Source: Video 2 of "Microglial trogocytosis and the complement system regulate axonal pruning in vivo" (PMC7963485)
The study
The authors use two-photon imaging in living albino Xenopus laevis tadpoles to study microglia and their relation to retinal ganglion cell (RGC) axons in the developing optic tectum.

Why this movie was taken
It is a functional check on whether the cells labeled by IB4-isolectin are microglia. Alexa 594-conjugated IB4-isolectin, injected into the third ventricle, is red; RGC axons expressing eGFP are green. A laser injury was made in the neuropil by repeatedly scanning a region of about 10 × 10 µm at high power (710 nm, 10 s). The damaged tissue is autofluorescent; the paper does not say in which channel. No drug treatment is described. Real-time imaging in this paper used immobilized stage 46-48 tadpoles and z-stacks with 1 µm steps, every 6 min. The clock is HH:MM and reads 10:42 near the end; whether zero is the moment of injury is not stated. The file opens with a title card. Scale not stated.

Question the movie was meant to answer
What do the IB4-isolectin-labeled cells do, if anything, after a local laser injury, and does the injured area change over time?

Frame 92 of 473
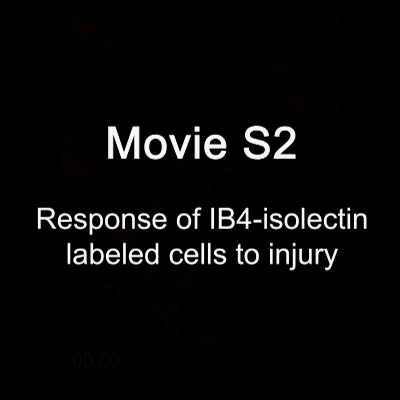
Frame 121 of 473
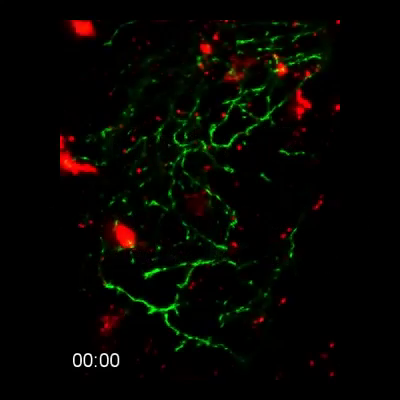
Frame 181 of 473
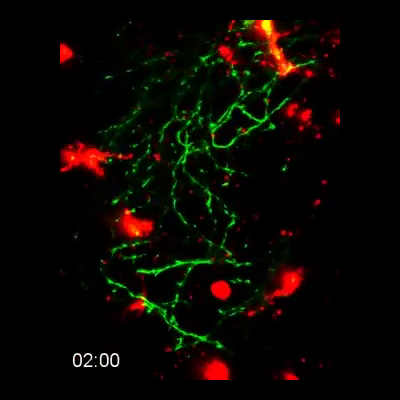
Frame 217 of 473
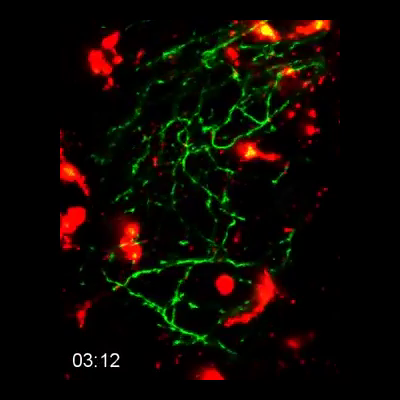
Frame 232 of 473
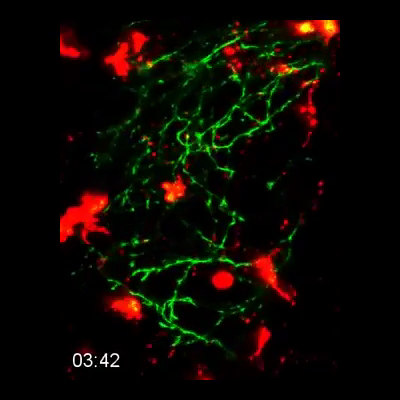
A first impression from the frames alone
Mixed-signal flecks at a probing process near axons, then inside the cell body: possible nibbling of healthy axons. Seen: at 00:24–01:18 this cell pushes a process toward nearby eGFP axon pieces, with a small mixed IB4/eGFP-channel fleck at the neck or tip of the process. After the process shortens (01:48–03:06), several flecks lie in the body. Inference: the cell may take small bites of axon membrane (trogocytosis) and pull them inward without any injury, while the main axon branches persist. A fleck was already present at 00:00, and overlap in depth or autofluorescent granules could look the same, so the sequence is suggestive and not proof. It matters because it would be routine pruning, separate from the injury response the movie was made to show.

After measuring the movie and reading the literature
Green speck carried into a microglial cell body
In one cell, before any injury, a green speck sat for about an hour in the neck of a microglial process beside a labelled nerve branch and then appeared to move into the cell body as the process shortened, but the cell already held similar specks at the start, so the movie cannot show a fresh bite.

What would prove a bite could not be tested: the file is a projection with saturated red and has no eGFP-free control. The two signs that could be tested, a shortened branch and a clear gain of green in the cell, did not appear.

Microglia in the tadpole tectum probe the axon field, and this paper argues that they take small bites of healthy retinal axons. The first reader saw a mixed-colour fleck in the neck of a microglial process, and later several in its body, and suggested nibbling.

The fleck is real, and the sequence precedes the lesion, which appears at 04:30. In the one cell tracked, one green punctum sits at about (147,239) from 00:48 to 01:36, is at (144,236) at 01:42, and is best matched to one at (139,230) at 01:48 as the process shortens. Green at the vacated site falls from 93 to 6, and an older body fleck moves the opposite way. Neither drift nor red bleed-through explains this. Material in or on the process was probably carried inward (0.75). The match across the last 6-min step is an inference.

The source of the material is untested. Flecks of similar brightness were in the cell from 00:00 to 00:18, and nearest-spot positions could trace one inclusion going out with the process and coming back. Mean green in the cell is 1.6 times higher later, and neck green rises before the move, which favours a bite, but early and late totals overlap. The branch ends at the same place before and after, and a dark trough separates it from the fleck in 7 of 7 time points sampled. A faint green bridge at 01:48, and a weaker bead near the vacated site later, could mean a partly bitten bouton or simple overlap.

Video 4 shows the authors' two trogocytosis examples; Video 3 has yellow-centred cells outside the labelled axon field. I did not count inward moves in any other cell. The paper reports basal green in microglia with no labelled axons, and used a pH-stable protein instead of eGFP to reduce quenching. Both weaken a reading from eGFP-channel flecks alone.

Bites from uninjured axons are the source paper's headline. Partial bouton engulfment with trafficking toward the soma is known in mouse slices, and branch-tip phagosomes moving to the body in zebrafish. What is left is one unreported, ambiguous fleck track. Pre-existing inclusion 0.45, fresh bite 0.30, overlap 0.22, imaging artefact 0.03.

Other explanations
1. Fresh trogocytosis of the neighbouring branch or bead, about 0.30. For: neck site beside the branch end; neck green rises 61 to 142 before the move; later mean cell green 1.6 times higher; faint green bridge at 01:48; the paper reports such uptake without injury. Against: flecks present before; no branch shortening and no lasting bead loss; a trough between branch and fleck in 7 of 7 time points sampled; green ranges overlap; eGFP should dim in acid compartments, yet body flecks stay bright for over an hour.
2. Depth overlap of an axon bead during the stationary hour, with an unrelated body fleck seen at 01:48, about 0.22. For: a fixed bead would also be stationary; a weaker bead is near the site later with no cell there. Against: the site drops to 6 as the process leaves, and there is an intermediate position at 01:42.
3. Bleed-through, drift or repeated frames, about 0.03. Against: checks.

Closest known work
Nearest: PMC7963485 (source paper, opened): same species, cells and axons; trogocytosis of uninjured RGC axons in vivo. Differs: pHtdGFP, 3D masks, whole-cell green rather than one tracked fleck. Left as new: only the track of one fleck in footage the authors used for injury, with its source unproven.
PMC5964317 (opened, passages): a presynaptic bouton partly engulfed and trafficked toward the microglial soma, some material left behind. Differs: mouse hippocampal slice culture, single optical planes.
PMC9674339 (opened, passages): zebrafish phagosomes form at branch tips and are transported to the microglial body. Differs: cargo is apoptotic neurons.
PMC13419375 (2026 preprint, opened, passages): microglia pinch off neurite parts holding proteolytic organelles. Differs: HRS label, mouse.
PMC7367682 (abstract only): autofluorescent storage bodies in microglia of healthy mouse and primate brain; relevant to the rival.

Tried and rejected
Drift and bleed-through: rejected as causes. Branch shortening or lasting gap: not found; the same profile does resolve the gap between branch and fleck. Net green gain: inconclusive, early and late ranges overlap. Population test over pre-injury cells: 0.13 to 0.61 spots per 100 px from axon-poor to axon-rich surroundings, Spearman 0.39 between axon density and mean green; overlap in projection predicts the same and cell-frames are not independent, so it does not discriminate. Axon-poor cells still had flecks, though some of these touch axon pieces. Not testable here: depth, red co-emission, tadpoles without eGFP. Not done: counting inward fleck moves in other cells.

